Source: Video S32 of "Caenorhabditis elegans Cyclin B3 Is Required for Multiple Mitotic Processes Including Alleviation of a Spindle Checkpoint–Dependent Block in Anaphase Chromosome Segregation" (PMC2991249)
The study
The authors deplete CYB-3 and other proteins by feeding worms double-stranded RNA, film the one-cell embryo, and test how CYB-3 relates to mitotic progression, the spindle assembly checkpoint and the motor protein dynein.

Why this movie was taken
DYLT-1 is a dynein light chain that earlier work reported to be a negative regulator of the dynein heavy chain. The authors combined dylt-1 RNAi with diluted cyb-3 RNAi; this movie shows dylt-1 RNAi without cyb-3 RNAi, for comparison. The embryo comes from an OD57 hermaphrodite, which expresses mCherry::histone H2B (red, chromosomes) and GFP::α-tubulin (green, microtubules). Single panel, spinning disk confocal, 60× lens, 1 µm z-sections. The methods give 30 s between images for live imaging; there is no printed clock. No scale bar is given. Part of a second object is in view at lower left; the paper does not describe it.

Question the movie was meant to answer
How do the chromosomes and spindle behave during the first mitosis, and with what timing, when DYLT-1 alone is depleted?

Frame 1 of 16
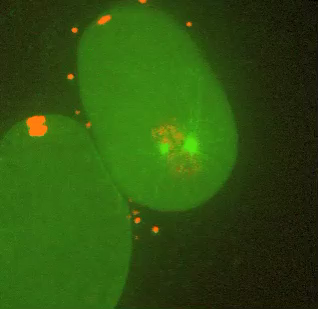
This is a one-cell *C. elegans* embryo preparing for its first mitosis. The egg and sperm each contribute a haploid pronucleus, and the sperm also brings the centrioles that form two centrosomes. Normally, dynein walking toward microtubule minus ends pulls the egg pronucleus to the sperm asters, then helps centre the pronuclei-centrosome complex and turn it onto the long axis. Dynein also acts at kinetochores and at the cortex, where it pulls on the spindle. DYLT-1 is a light chain reported to restrain the dynein heavy chain, so its depletion tests whether releasing that brake alone alters chromosome behaviour or mitotic timing.

The pronuclei have already met, in the half of the cell opposite the compact H2B body at the far tip. That body is probably a polar body, marking the anterior, so the nearer pronucleus is probably maternal. H2B is resolved into speckles and short clumps, indicating chromosomes condensing in prophase. Tubulin is concentrated at two separated centrosomes flanking the pronuclear junction, with faint astral fibres and no spindle yet. Their axis still lies across the embryo, so centration and rotation remain to be done; their unequal brightness may simply reflect depth. Dynein-dependent pronuclear meeting has therefore succeeded. The neighbour is probably another embryo.

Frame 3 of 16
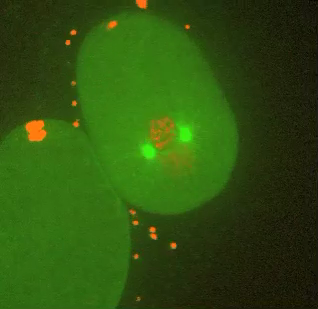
The embryo is still in prophase, and over roughly one minute its two centrosomes have moved apart along the seam between the pronuclei. Their spacing has grown by about half, mostly in the first 30 s. Dynein on the nuclear envelopes and at the cortex, pulling on astral microtubules, is known to help drive this separation, so it is probably working here. Some of the gain could be a centrosome tilting into the focal plane: the two now have similar tubulin brightness, consistent with depth explaining their earlier mismatch, although maturation could also contribute.

The pronuclei-centrosome complex has moved about 5% of the egg's length toward the anterior and swung by about 17°, so centration and rotation have both begun, although the axis still lies almost straight across the egg. In the anterior pronucleus, H2B now resolves into sharper threads as condensation advances; the other looks blurred, probably because it lies out of focus. The pronuclei remain separate and the anterior one is a tubulin-poor disc against the bright asters, so its envelope still excludes tubulin.

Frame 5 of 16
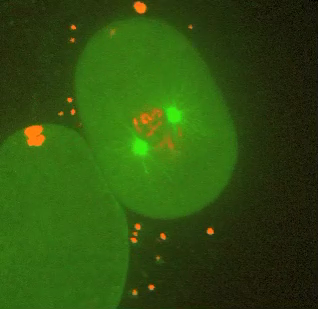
The embryo is centring and rotating its pronuclei-centrosome complex while its chromosomes finish condensing. Over about a minute, the complex has moved roughly a twelfth of the egg's length toward the anterior at a fairly steady pace, bringing it close to the cell's middle. The centrosome axis has turned by nearly 20°, mostly in the first 30 s, but still lies about 70° from the long axis, so alignment is far from complete. In wild type, dynein pulling on astral microtubules drives both movements, so enough force-generating dynein is probably working despite DYLT-1 depletion.

The centrosomes have separated by only about another 15%, while their tubulin signal has broadened and their astral fibres have lengthened, consistent with maturation increasing microtubule nucleation. H2B in the anterior pronucleus has progressed from fine threads to thick, separate rods; rods are also visible in the posterior one, partly because it is now better focused. The anterior pronucleus is still a tubulin-poor disc and a haze of unbound H2B still fills both pronuclei, so the barrier of the anterior envelope is probably intact and the cell is in late prophase.

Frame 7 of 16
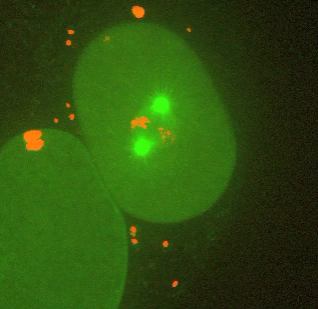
The embryo has passed from late prophase into prometaphase. Within the first 30 s, the tubulin-poor disc of the anterior pronucleus disappeared and the haze of unbound H2B around both chromosome sets dispersed, leaving only the chromosomes. Soluble tubulin entering as nuclear H2B leaves is what a leaky envelope produces, so the pronuclei were probably permeabilised between 2 and 2.5 min, although no envelope marker shows it. In the next 30 s, tubulin brightened between the poles as microtubules invaded. The anterior set's separate rods drew into a dense clump, mostly in the last 30 s; the posterior set remains a looser cluster. Continued condensation and early microtubule capture could both contribute.

The parental sets still occupy opposite sides of the pole-to-pole axis, along the future metaphase plate, so congression is incomplete. The centrosomes keep nearly constant spacing, but their tubulin signal has expanded further, consistent with continued maturation. Centration is essentially complete. Rotation continues but unevenly, about 15° and then 7°, leaving the axis nearly 50° oblique. Alignment must therefore finish during spindle assembly; this frame alone cannot attribute that timing to DYLT-1 loss.

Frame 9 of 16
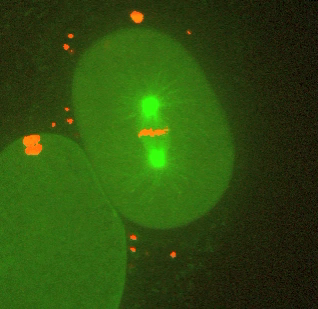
The embryo has assembled a bipolar spindle and reached metaphase, or very nearly so. The two parental chromosome sets first merged into a loose, uneven band over about 30 s. In the next 30 s, they tightened into a single thin plate midway between the poles and perpendicular to the spindle. Tubulin now fills the space from each pole to the plate, so kinetochore microtubules are probably balancing pulls along the holocentric chromosomes. No stray chromosome is visible, so congression does not appear to need full DYLT-1 levels, if the RNAi worked.

Rotation sped up, from roughly 10° in the first half to about 20° in the second, leaving the spindle about 15° off the long axis. Pole spacing grew by about 15%, mostly late, as the plate formed; in wild type, elongation also begins before anaphase, about 80 s ahead of it (PMC8956289). Longer astral fibres reach toward the cortex, where dynein probably pulls on them. The spindle remains central. With sisters still unseparated, it is too early to judge whether anaphase timing is normal.

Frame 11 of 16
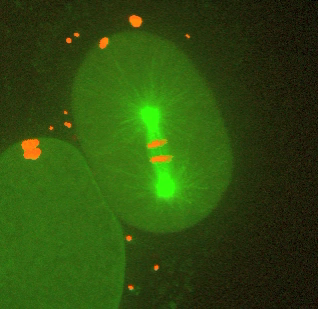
The embryo has entered anaphase. Its chromosomes held a single, more compact plate for the first 30 s, with sister sets separating in the next 30 s. Separase has presumably cleaved cohesin after APC/C activation. Two parallel bars with no visible bridge or laggard indicate clean separation so far, and metaphase was brief, so dylt-1 RNAi alone causes no prolonged arrest; subtle delays need a control.

Pole spacing grew by about 12%, then another 20–25% as sisters parted, while the pole-to-chromosome distance did not shorten overall. Spindle elongation (anaphase B) therefore explains most of the separation, as is typical of this embryo.

The spindle also shifted posteriorly by 7–8% of the egg's length, beginning before the sisters parted and mainly through posterior pole movement. In wild type, stronger posterior cortical pulling by GPR-1/2, LIN-5 and dynein does this. The axis swung about 15°, then partly returned, ending near the long axis. The polar body on the anterior surface has come back into focus beside the one lying farther out, which supports the polarity assignment.

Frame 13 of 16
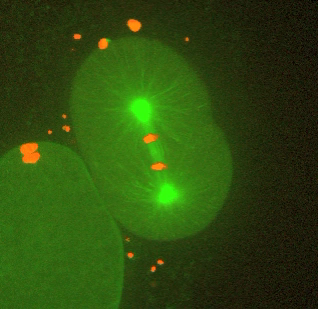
The embryo is in late anaphase, and its first cleavage furrow is starting. Over about a minute, sister sets moved from about 20% to a third of the pole spacing apart. Pole-to-chromosome distance barely changed while the spindle lengthened by about a quarter, so anaphase B still does the work. Cortical dynein pulling outward on the longer asters probably drives it, with no visible bridges or laggards.

The spindle swung about 15° and then back by about 10°, with the posterior pole making the larger return excursion. Wild-type spindles rock this way too, and 30 s sampling is too coarse to say whether DYLT-1 loss exaggerates it.

Microtubules have thinned between poles and chromosomes, leaving fine, bowed midzone bundles between the sisters. An indentation appears on the side away from the neighbour, level with the anterior half of the midzone. Aster and midzone signals probably activate RhoA and myosin there. Furrowing from one side first is normal in this zygote (PMC12013513), so contact with the neighbour need not explain it. Anaphase is therefore proceeding into cytokinesis without a visible block.

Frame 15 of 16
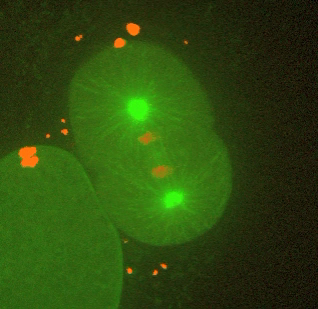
The embryo is moving from late anaphase towards telophase. The poles moved about 10% farther apart in a minute, roughly half the earlier rate, and the sister sets about a fifth; pole-to-chromosome distance barely changed, so anaphase B is still acting but slowing. Rocking has subsided, with the axis now turning only a few degrees.

H2B on both sister sets has become fainter and more diffuse, mainly in the last 30 s, while the polar bodies stay bright. That suggests chromatin starting to decondense as CDK activity falls, although focus drift could contribute. Tubulin has also faded from the midzone and around the chromosomes, while long astral fibres extend towards the cortex. The posterior centrosome has changed from round to elongated, almost perpendicular to the spindle, while the anterior one stays rounder. In wild type, pulling on astral microtubules flattens it as its scaffold weakens after anaphase onset (PMC7147112).

The furrow deepened in the first 30 s and then made no further clear progress, remaining one-sided. The anterior flank opposite it flattens as the surface-attached polar body shifts towards the furrow side, perhaps carried by actomyosin flow; the other stays put, probably held in the eggshell. Mitotic exit thus looks under way despite dylt-1 RNAi, but completion of cytokinesis remains unseen.

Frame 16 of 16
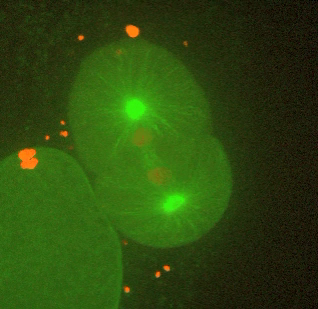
The embryo is in telophase, rebuilding a nucleus around each sister set. In 30 s, H2B has changed from compact, ragged masses into larger, fainter, rounded discs, while one polar body stays bright. This strengthens the case for decondensation over focus drift. Envelopes have probably re-formed, though no marker shows them.

The poles moved only about 5% farther apart and the nuclei about 15%, with pole-to-nucleus distance nearly constant, so anaphase B is ending. The posterior centrosome has flattened further, almost perpendicular to the spindle axis. In wild type, GPR-1/2-dependent cortical pulling on astral microtubules deforms it this way (PMC7147112), so such pulling probably persists here.

A tubulin patch remains between the nuclei, so the earlier midzone fading was probably partly focus. The furrow has sharpened level with this patch but is still one-sided, leaving cytokinesis incomplete. Under dylt-1 RNAi, chromosomes congressed, separated about 2.5 min after probable envelope permeabilisation and re-formed nuclei with no evident arrest. Wild-type embryos take about 160 s for the same interval (PMC8956289), so any delay or acceleration here is small.

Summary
In the one-cell embryo, centrosome-nucleated microtubules join and position the pronuclei, then build the spindle; dynein normally supplies much of the pulling. Assuming 30 s per frame, the pronuclei had already met at 0 min. During prophase, chromosomes condensed from speckles to rods, the centrosomes separated, and the complex moved toward the cell centre while rotating (0–2 min). By 2.5 min tubulin was no longer excluded from the anterior pronucleus and unbound H2B had dispersed, suggesting envelope permeabilisation while the axis was still about 55° oblique. By 4 min both parental sets had formed one plate on a spindle about 15° off the long axis. Sisters separated between 4.5 and 5 min as the spindle shifted posteriorly. The poles then moved apart while pole-to-chromosome distance changed little, so anaphase B did most of the separation, probably through cortical pulling. The spindle rocked, a furrow began by 6 min, and the posterior centrosome flattened from 6.5 min. By 7.5 min H2B lay in faint, rounded nuclei and the one-sided furrow remained incomplete.

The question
The movie answers the behaviour part clearly for this embryo, and timing within its 30 s sampling. With DYLT-1 alone targeted, chromosomes condensed (frames 1–5), congressed into a tight plate without visible strays (frame 9), separated without visible bridges or laggards (frames 11–13) and formed telophase nuclei (frame 16). The spindle stayed bipolar, aligned late and elongated. Anaphase began about 2.5 min after probable permeabilisation (frames 6–11; possible range 2–3 min). The same events are 3 min apart in the paper's control embryo (Video S5; range 2.5–3.5 min), and published wild type takes about 160 s (PMC8956289). The furrow first appeared one minute after visible sister separation in both movies. There was therefore no arrest or large delay. One embryo, without a measure of knockdown, cannot exclude a subtle delay, acceleration or weak depletion.

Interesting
1. Rotation finished late: the axis was about 55° oblique at probable permeabilisation and aligned during spindle assembly (frames 6–10). The control embryo also finished late, but was only about 33° oblique at that stage. Altered dynein pulling could cause the difference, but so could normal variation or pressure from the neighbour. I am confident of the angles, not of the cause. Track centrosomes in 3D with an envelope marker, in isolated control and dylt-1 RNAi embryos.

2. The furrow entered only from the side away from the neighbour (frames 13–16). Starting on one side is normal (PMC12013513) and occurs in the isolated control, but there the second side followed within about a minute; here it had not after 90 s. Contact might hold that side back. The asymmetry is clear in this plane; its cause is uncertain. Image myosin in full z-stacks, with and without neighbours.

3. The posterior centrosome flattened while the anterior stayed rounder (frames 14–16). This resembles wild type, where GPR-1/2-dependent cortical pulling deforms weakened centrosomes (PMC7147112), and suggests that posterior-biased pulling persists; confidence is moderate because tilt could contribute. Test with gpr-1/2 RNAi, and compare pole recoil after spindle cutting with and without dylt-1 RNAi.

